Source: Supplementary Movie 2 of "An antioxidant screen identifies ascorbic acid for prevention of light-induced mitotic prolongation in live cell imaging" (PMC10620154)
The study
The authors film dividing human RPE1 cells (non-transformed, diploid) by spinning disk confocal microscopy, and test how the dose of excitation light affects mitosis and whether changes to the imaging procedure alter this effect.

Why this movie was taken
It compares cells by how long they were imaged before mitosis, and by cell-cycle synchronization. Four panels, left to right: a cell entering mitosis in the first half of a 12 h acquisition (0-6 h); one entering in the latter half (6-12 h); cells synchronized with 300 nM palbociclib (CDK4/6 inhibitor), then released; cells synchronized by serum starvation plus 1 µM aphidicolin, then released. All are under the high 488 nm light condition. Green: H2B-mNeonGreen (chromosomes). Red: TUBG1-mRuby2 (γ-tubulin, centrosomes). Stacks of 21 planes, 1 µm apart, shown as projections, were taken every 3 min. The printed clock runs from -12 to 42 min; 0 is nuclear envelope breakdown. Neighbouring cells need not be aligned to this clock. No scale is given for the movie.

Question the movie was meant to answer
How does the course and timing of mitosis compare among the four conditions?

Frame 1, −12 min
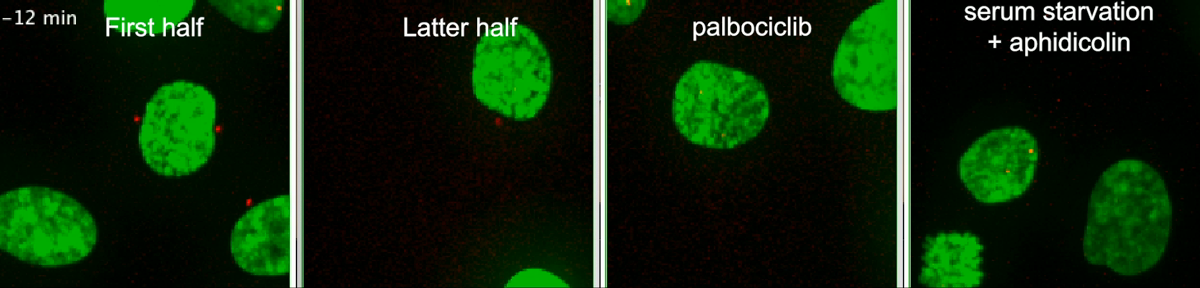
These RPE1 cells are about to rebuild themselves for division. In G2 and prophase, rising CDK1-cyclin B activity drives condensin to compact the duplicated chromosomes, while the two centrosomes recruit extra γ-tubulin, the template for microtubule nucleation, and are pushed apart, mainly by the kinesin Eg5. Once the envelope breaks down, microtubules capture kinetochores, and the spindle assembly checkpoint delays anaphase until all are attached. Time from breakdown to anaphase therefore reports how easily a cell makes those attachments. Intense 488 nm light can generate reactive oxygen species and damage DNA or proteins; the experiment asks whether prior exposure, or the arrest used to synchronize cells, changes that timing.

Twelve minutes before breakdown, all four followed cells still hold H2B within smooth-edged nuclei, and its mottled, partly thread-like texture suggests prophase condensation is under way. The first-half cell has already placed its centrosomes on opposite sides of the nucleus. The palbociclib cell carries two weak γ-tubulin spots about half a nuclear length apart, and the starvation/aphidicolin cell two over its nucleus, slightly closer together, so both have begun separating their pair. Only one spot is clear in the latter-half cell, so its separation cannot be judged. A neighbour of the starvation/aphidicolin cell, with clumped, jagged-edged chromatin, is probably further into mitosis.

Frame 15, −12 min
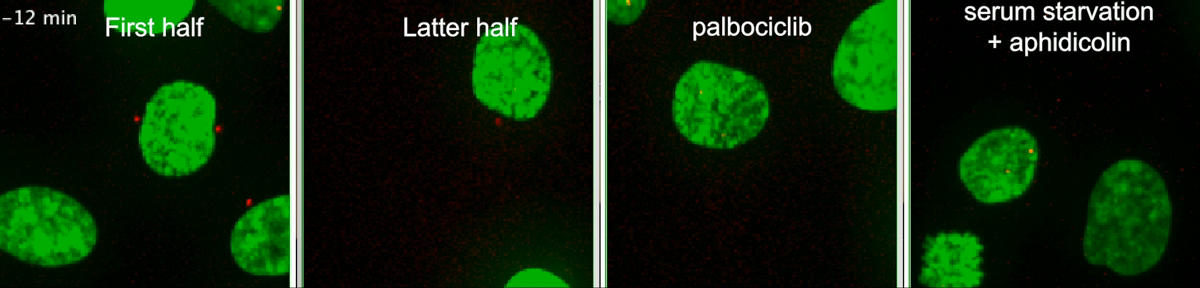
The four cells have not advanced: the printed clock still reads −12 min and the same time point is being held, so no biological time has passed. The unchanged chromatin and centrosomes therefore say nothing about a pause in prophase, or about whether light exposure or synchronization slows entry into mitosis.

The latter-half cell still shows only one convincing γ-tubulin spot, just outside its nucleus. Its partner could be hidden close to the first or be too dim to detect through the nucleus, so a separation defect cannot be inferred.

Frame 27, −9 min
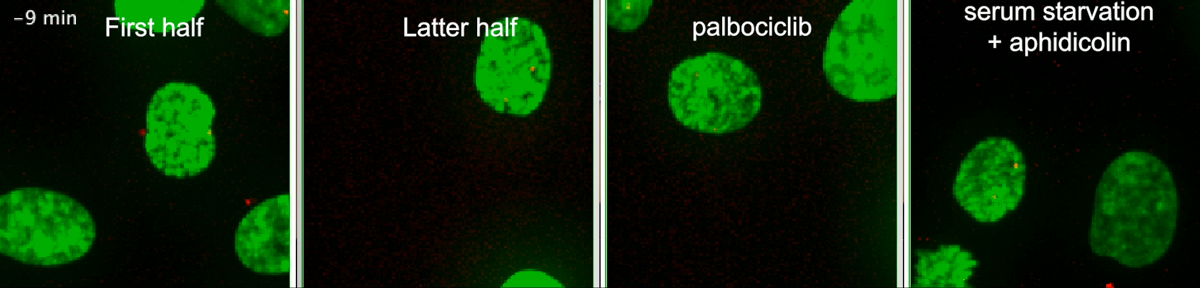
All four followed cells remain in prophase with H2B still confined to a nuclear outline, while their centrosomes shift relative to the nucleus. The clearest change is in the first-half cell, whose nucleus has become notched exactly where one γ-tubulin spot now sits. In other human cells, dynein anchored at nuclear pores pulls centrosomes against the envelope in late G2 and prophase, denting it and later helping to tear it; that probably explains this notch, though dynein is not labelled here.

The latter-half cell now shows a pair: one γ-tubulin spot just inside the nuclear margin where the single outside spot had been, and a brighter one over the nucleus, nearly half a nuclear length away. The outside centrosome has most simply been drawn onto the nucleus while its partner, already there but too dim to call, came into view, so this cell too has separated its centrosomes. In the starvation/aphidicolin cell the two spots lie slightly farther apart, but nuclear turning or tilting could produce that in projection. The palbociclib cell's chromatin shows coarser gaps, consistent with continued condensation. Nothing yet distinguishes the conditions in timing.

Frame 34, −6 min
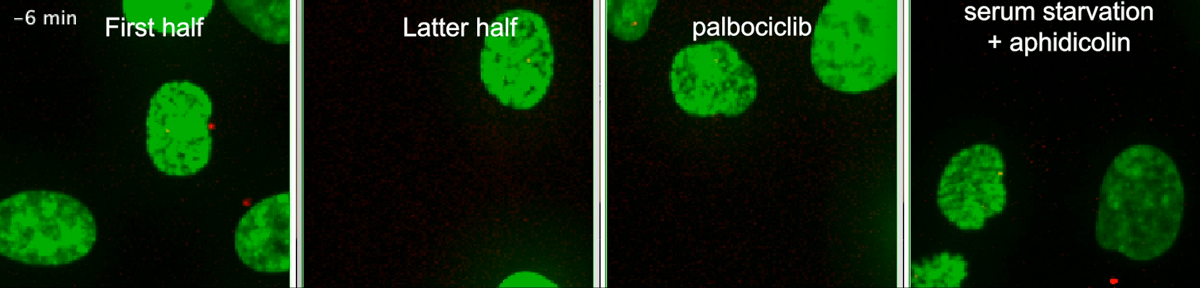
Nuclear deformation has spread to the two synchronized cells, as expected when centrosomal microtubules pull on an envelope that is still holding. The starvation/aphidicolin nucleus now has a shallow dent where its brighter γ-tubulin spot sits, and a deeper cleft not far from the fading second spot. The palbociclib nucleus has become lobed, but its faint spot does not clearly lie in a dent, so cortical tension or cell rounding could contribute.

In the first-half cell, one centrosome now sits just outside the notched side while the other has moved in from the opposite margin to overlie the nucleus. Their projected separation has shortened by about a third in 3 min. The centrosome axis may be tilting, or the pair may really be drawing in: in other human cells, forces opposing Eg5 push separated centrosomes back toward the centre of the nucleus before breakdown (PMC7262599). The latter-half nucleus stays smooth, with one weak spot near its middle; its other centrosome is no longer convincing.

H2B is coarser or more thread-like but remains sharply bounded in all four cells, consistent with late prophase before breakdown. Because the clock is aligned to breakdown, these shape differences do not show a timing difference between conditions.

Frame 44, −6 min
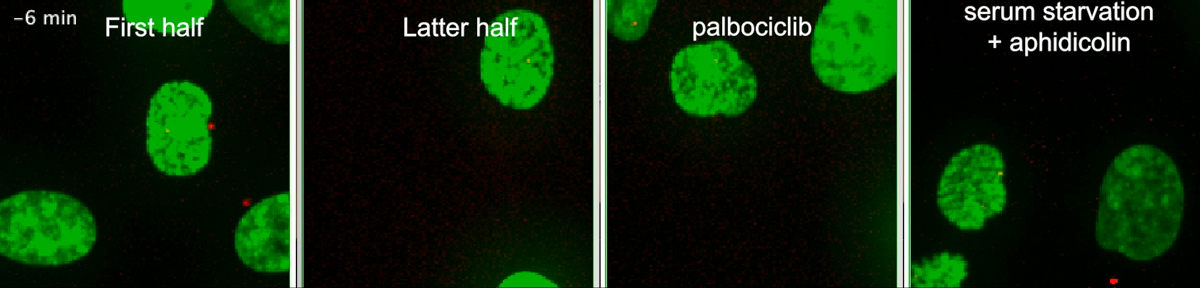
The four cells have not advanced: the clock still reads −6 min and the same time point is being held, so the unchanged H2B and γ-tubulin patterns reveal no pause before envelope breakdown and no difference between conditions. All four remain in late prophase, with condensing chromatin still confined within a nuclear outline.

One point about the palbociclib cell can be refined. Its visible γ-tubulin spot lies over the nucleus, away from the small notch on the opposite margin, where there is at most a trace of γ-tubulin signal barely above background. If that trace is the second centrosome, microtubule pulling could explain the notch, as proposed for the first-half cell. The signal is too weak to settle this, and cell rounding or uneven tension on the envelope remains possible.

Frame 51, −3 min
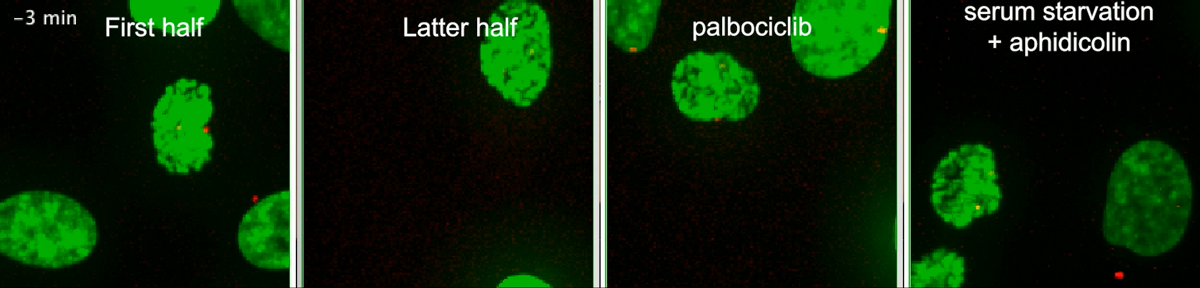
Chromosome condensation is now advanced enough to roughen the nuclear outline. It is clearest in the first-half cell, where H2B has resolved into short, thick segments and the once smooth margin is scalloped. Condensed chromosomes are probably pressing against, or pulling away from, an envelope about to fail. Because H2B reports the envelope only indirectly, a first local rupture cannot be excluded. One centrosome still sits in this cell's notch, now closer in projection to its partner.

In the palbociclib cell, a γ-tubulin spot is now more convincing at the notched margin, opposite the spot over the nucleus. This supports a separated centrosome pair and strengthens microtubule pulling as an explanation for the notch. The starvation/aphidicolin cell's chromatin has opened into coarse strands with larger gaps. Its two centrosomes keep their places relative to the nucleus, but the one by the cleft is now the brighter, more likely a change in depth than an exchange of positions. The latter-half nucleus has lost its smooth oval shape and tapers at one end; a weak second γ-tubulin spot again overlies it, about a third of a nuclear length from the brighter one, so its pair is still apart.

All four look close to breakdown, but alignment to that event still prevents any timing comparison.

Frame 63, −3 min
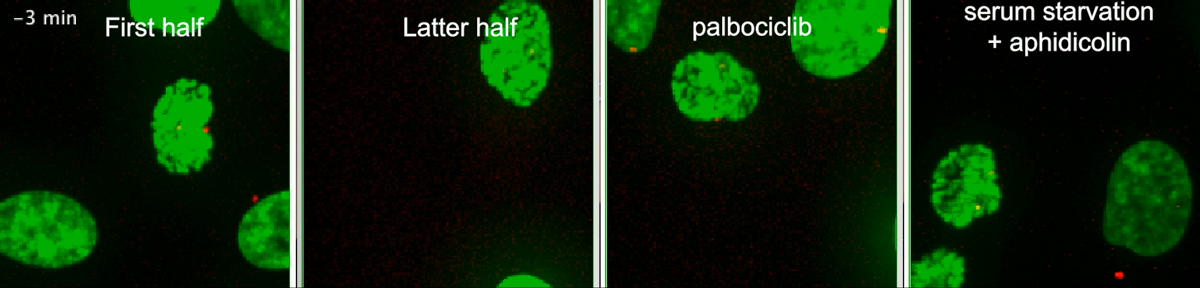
The four cells have not advanced: the clock still reads −3 min and the same time point is being held, so the unchanged H2B and γ-tubulin patterns reveal neither a stall just before envelope breakdown nor a difference between conditions. All four remain in late prophase, with condensed chromatin still gathered within a nuclear outline.

The latter-half cell's two γ-tubulin spots differ in brightness, probably because of depth or γ-tubulin content. Both lie over the nucleus in the same relation as 6 min earlier, so this cell brings a separated centrosome pair to breakdown despite its longer light exposure.

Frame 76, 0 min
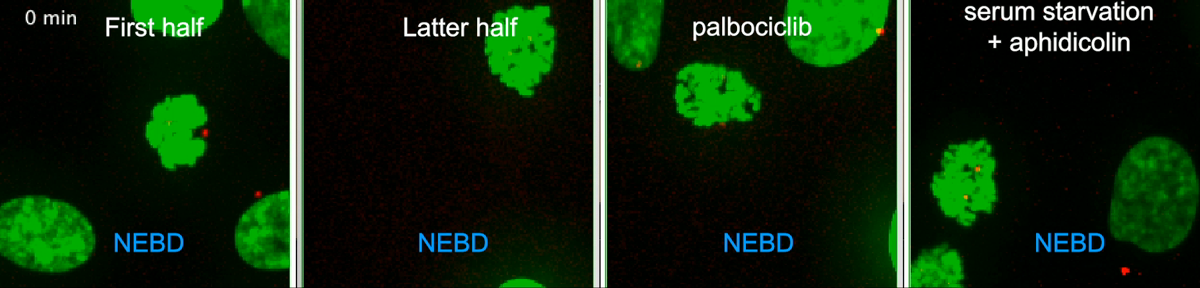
The nuclear envelopes have now broken down in all four cells, so spindle microtubules can reach the chromosomes and the clock for checkpoint-controlled attachment starts. CDK1-driven disassembly of lamins and nuclear pores is the known cause. H2B shows the result: the bounded outlines have given way to ragged chromosome masses.

In the first-half cell, the chromosomes have drawn into a smaller, denser cluster with a deep cleft facing the brighter centrosome, covering about a quarter less area than 3 min earlier. Microtubules growing from that pole are probably pushing or rearranging chromosomes there. In other work on human cells, including RPE1, actomyosin on envelope remnants also contracts to gather chromosomes (PMC13258745), which could explain the smaller cluster. The other three masses look more open, but projection and orientation could account for that.

The starvation/aphidicolin cell now shows two clear γ-tubulin spots over its chromatin, supporting a separated pair. The latter-half cell has two weak ones, closer together over its chromatin, so its spindle axis is probably steeply tilted. Breakdown is the alignment point, so differences in timing can only emerge from here.

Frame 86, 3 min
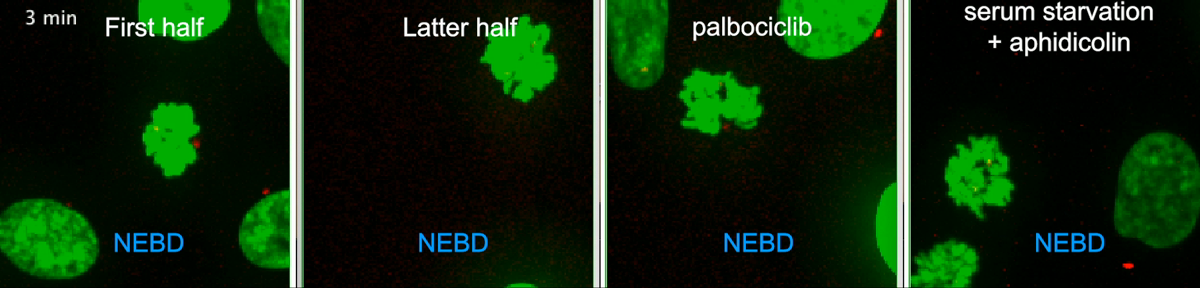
All four cells are now in early prometaphase, with their chromosomes being rearranged around forming spindles. The starvation/aphidicolin cell shows this best: its chromosomes have opened into a ragged ring around gaps lying between the two γ-tubulin spots, with thick arms pointing outward. In other work on RPE1 cells, chromosomes form a similar ring around the nascent spindle as microtubules fill its centre and chromokinesins push arms outward, exposing kinetochores to capture. That probably explains this pattern, although microtubules are unlabelled here.

The palbociclib cell's chromatin has split into two lobes, its cleft widening beside the marginal centrosome, consistent with microtubule pushing. The first-half cell's mass has narrowed, and its fainter centrosome now lies near the margin opposite the brighter one, supporting opposed poles. The latter-half chromosomes have become more jagged, with two weak γ-tubulin spots toward opposite sides and farther apart than at breakdown, so its poles are probably separating or its spindle tilting into view.

No cell has a convincing metaphase plate. The first-half cell's compactness may mean faster gathering, but could reflect viewing angle, so no timing difference is established.

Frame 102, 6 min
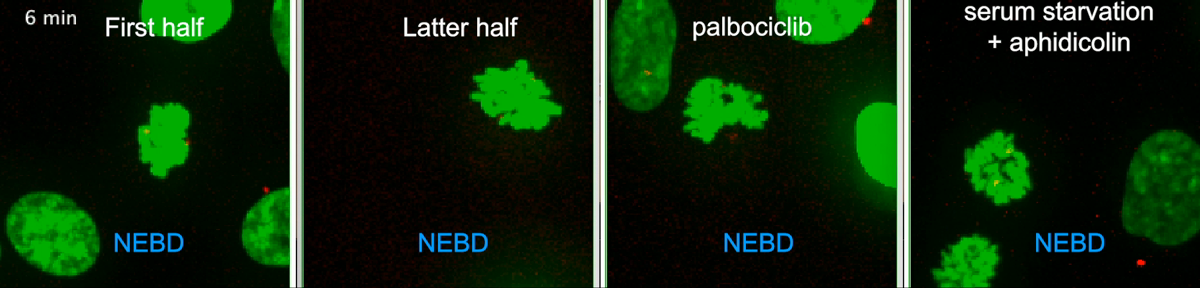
All four cells are in prometaphase, gathering their chromosomes between the spindle poles, and the first-half cell appears to be furthest along. Its chromosomes have drawn into a shorter, narrower block, with one γ-tubulin spot on each long side. Chromosomes lying across the pole-to-pole axis are what biorientation and congression would produce, with kinetochore microtubules and motors such as CENP-E probably bringing them toward the equator. The block is still too thick and irregular to call a metaphase plate.

The starvation/aphidicolin cell has pulled in its protruding arms, making its ring rounder and more compact while internal gaps persist. Its two γ-tubulin spots still overlie the chromatin, so the spindle is probably viewed obliquely. The palbociclib cell's lobes have become an arch around the weak marginal centrosome, consistent with chromosomes wrapping around that side of the spindle. The latter-half chromosomes have spread into a broader mass with projecting arms, with one weak γ-tubulin spot near each long margin. These poles are now twice as far apart in projection as at breakdown, so a bipolar spindle is already forming.

The latter-half and palbociclib cells look less compact, but spindle orientation could explain this; no delay is established.

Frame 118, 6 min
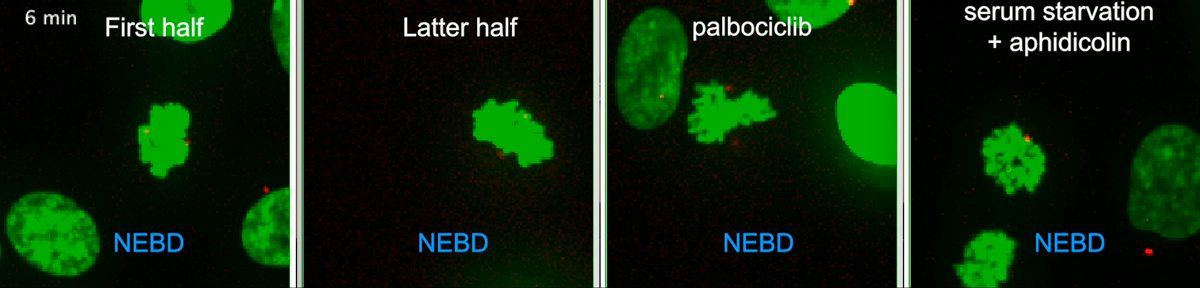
The latter-half cell is now congressing its chromosomes on a clearly bipolar spindle. Its broad mass has drawn in its projecting arms and narrowed by about a fifth into a slanted band, with one γ-tubulin spot on each long side, as expected when biorienting kinetochores and motors bring chromosomes to the equator.

The palbociclib cell's arch has closed into a wedge lying between two weak γ-tubulin spots, supporting a bipolar spindle, though chromosomes still protrude at one end. The starvation/aphidicolin cell remains in prometaphase: its ring is still rounded with internal gaps, and only one spot is clear at its margin, so its spindle may have tilted.

The first-half cell and the clock have not changed, so the other panels have probably advanced to the next time point first; comparing progress across conditions here would be misleading.

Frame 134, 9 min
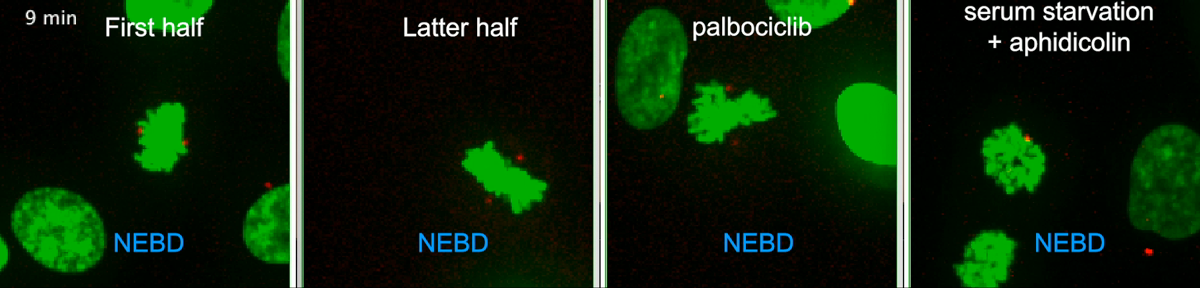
The latter-half cell is now close to metaphase, with its spindle probably lengthening or settling into the imaging plane as its chromosomes congress. Its H2B band has narrowed, and both γ-tubulin spots, previously at or over the chromatin edge, now stand clear on opposite sides. Balanced kinetochore pulling and polar ejection forces probably hold chromosomes near the equator, but a few arms still project near the ends, so alignment may be incomplete. The poles and chromosomes also shifted together; spindle movement and whole-cell drift cannot be separated without a visible cell boundary.

The first-half cell's block has tilted slightly, with its centrosomes now more clearly outside it, consistent with continuing bipolar assembly; it remains thick for a metaphase plate. The palbociclib and starvation/aphidicolin cells are unchanged, but their panels are held, so this is not evidence of a mitotic delay. The latter-half panel seems to have advanced again separately, so its apparent lead is not reliable either.

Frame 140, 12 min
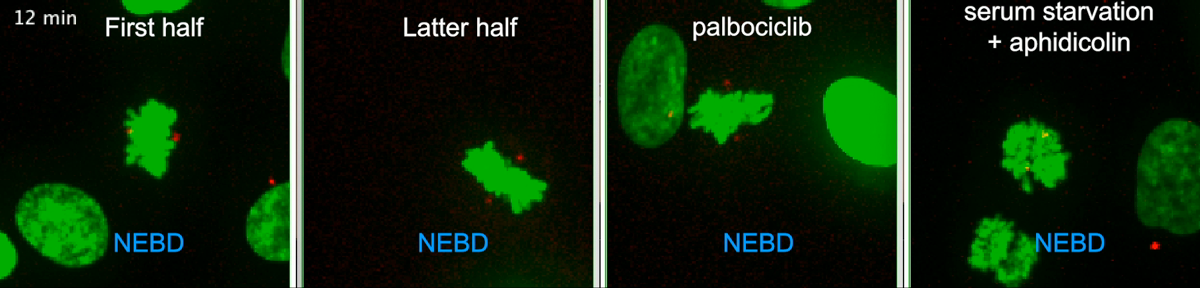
The starvation/aphidicolin cell is still in prometaphase, with its chromosomes unevenly gathered about 12 min after breakdown. Its ring has opened into lobes around a cleft, and both γ-tubulin spots are now clear, one over the chromatin and one in the cleft. A dimmer H2B-labelled piece projects beyond the cleft's spot, on the far side from the other pole. It is probably a chromosome or arm near the pole, of the kind that dynein and then CENP-E normally bring to the equator, though depth could mislead. The spots' spacing barely changed, so the earlier suggestion of spindle tilt is weakened. Beside it, the neighbour that already looked mitotic at −12 min has split its chromatin into two lobes, probably starting anaphase, so its own mitosis has lasted at least about 24 min.

The palbociclib cell has drawn its wedge into a flatter band between its poles, consistent with continued congression, but one end still tapers outward. The first-half block has become more jagged with sideways arms, so its chromosomes are still being repositioned and its early lead has not become a clear plate. The latter-half panel is unchanged, probably held after advancing early. No followed cell has entered anaphase, so no delay can be assigned.

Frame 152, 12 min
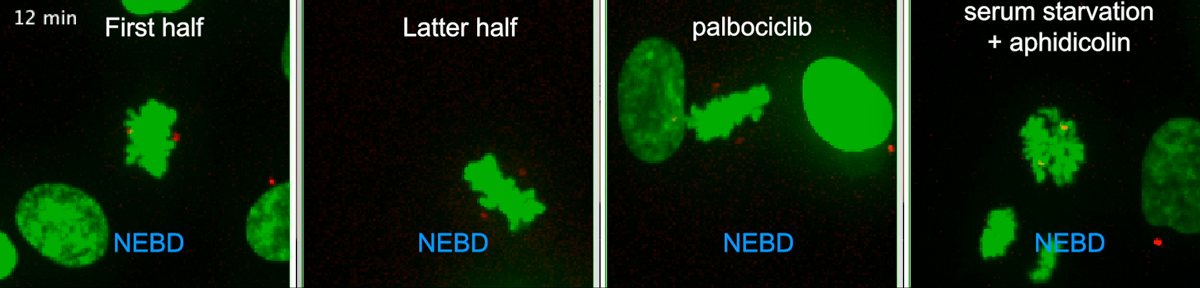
The palbociclib cell has continued congressing its chromosomes, gathering its wedge into a longer, slimmer slanted band between two weak γ-tubulin poles. This fits kinetochores biorienting and motors moving chromosomes to the equator, though the ragged edges mean some may not yet be aligned.

The starvation/aphidicolin cell remains in prometaphase. Its chromosomes are less ring-like, but gaps persist and both centrosomes still overlie chromatin; a dimmer H2B-labelled piece now lies apart beside one pole, with an arm reaching past the other. These are probably chromosomes not yet brought to the equator, which would keep the checkpoint active. Beside it, the untracked neighbour's two chromatin lobes have separated further into compact, smoother masses, most consistent with anaphase, so at least one cell in this field appears able to segregate its chromosomes.

The latter-half band keeps its width and its poles stay well apart, so most chromosomes are probably at the equator, but jagged arms at its ends suggest that a few are not yet aligned. The first-half panel is held, so progress cannot yet be ranked.

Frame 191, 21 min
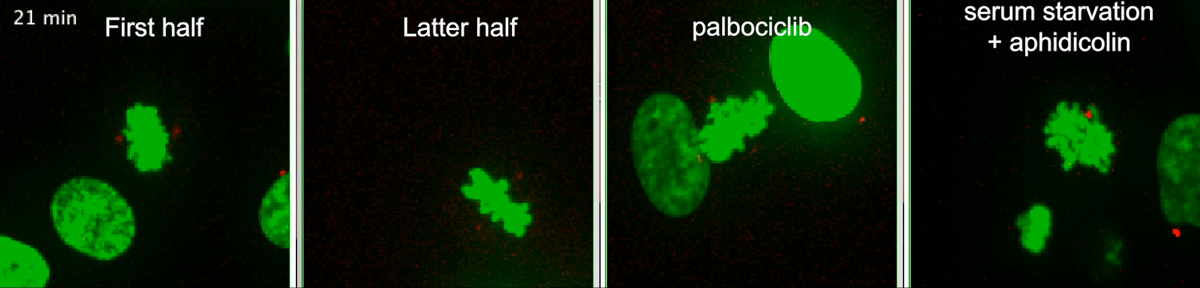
All four cells are still holding their sister chromatids together 21 min after envelope breakdown, as expected while the checkpoint is unsatisfied or only just being silenced. The first-half cell has made the clearest progress: after briefly broadening, its block has narrowed and lost most of its sideways arms, with a γ-tubulin pole on each side, so it is nearing metaphase. The latter-half band has also slimmed, but its edges remain knobbly.

The palbociclib band has instead become thicker and more ragged between its poles. Its chromosomes may be losing alignment, but a tilting spindle would look the same. The starvation/aphidicolin cell has drawn in its outlying pieces and closed most gaps, yet forms a rounded mass with only one clear pole at its edge, so it is either still congressing or viewed obliquely.

Its neighbour's separated chromatin masses moved farther apart, strengthening the anaphase reading; one then faded, probably by leaving the imaged depth. In the same study's other movies, the low-light and control cells shown had segregated by 18 min, so all four cells here are already somewhat later than those examples, though single cells cannot establish a delay.

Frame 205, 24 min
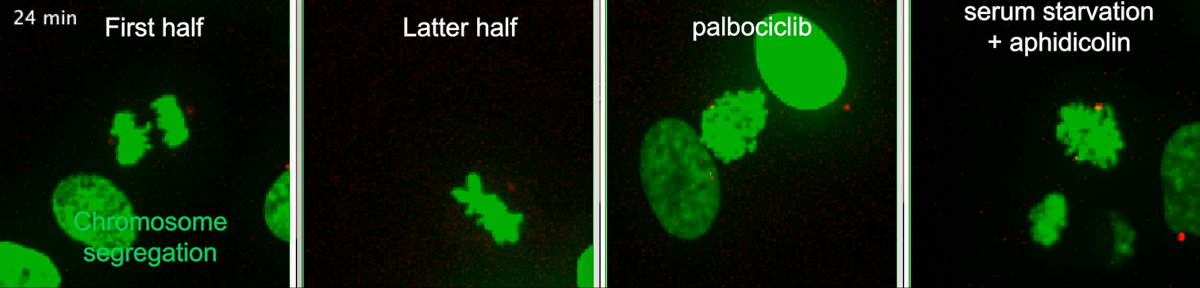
The first-half cell has entered anaphase, the first followed cell to do so: its checkpoint has been satisfied or silenced, allowing APC/C-Cdc20 to trigger separase, which cuts the cohesin holding sister chromatids together. Its single H2B block has become two masses, each with a γ-tubulin pole on its outer side. Finger-like arms from one mass point back toward its sister, as expected when kinetochores lead and long arms trail; no chromatin bridge is evident across the gap.

The other three remain unsegregated. The latter-half cell keeps a band with a forked end, so some chromosomes may still be aligning. The palbociclib mass is broader and rounder, from chromosome scattering or spindle tilt, and the starvation/aphidicolin mass remains rounded and ragged. This is the first real divergence in timing, consistent with delay in the others, but there is only one followed cell per condition.

The starvation/aphidicolin neighbour's two masses look larger and more mottled, possibly decondensing in telophase.

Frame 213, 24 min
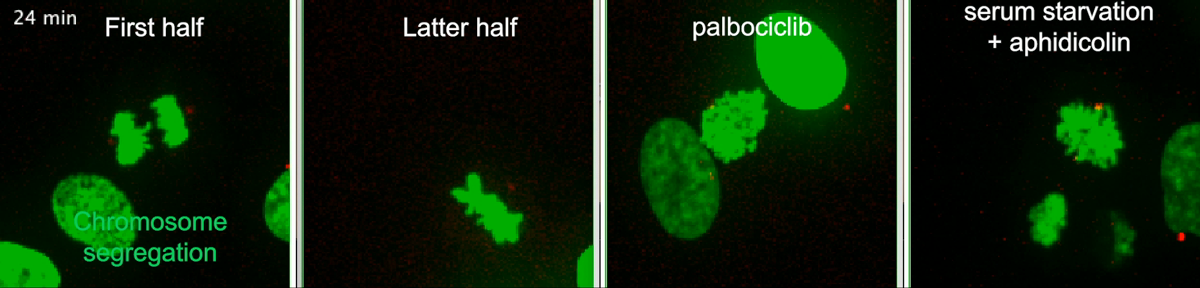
The four cells have not advanced: the clock still reads 24 min and the same time point is being held. The unsegregated chromosomes in three of them therefore add no evidence of further delay, and the first-half cell's anaphase has not stalled.

Two points can be refined. In the first-half cell, one trailing chromosome arm nearly spans the gap to the sister mass. It is probably a long arm still being drawn poleward, but a thin bridge or incompletely resolved sister chromatids cannot be excluded until the masses move farther apart.

The starvation/aphidicolin cell has a weak γ-tubulin spot at the margin roughly opposite its bright one. If that is the second centrosome, its spindle is probably bipolar with both poles near the chromatin edge, so incomplete congression or an oblique view could explain the rounded mass. The palbociclib mass, with small internal gaps and one convincing pole at its margin, is equally ambiguous.

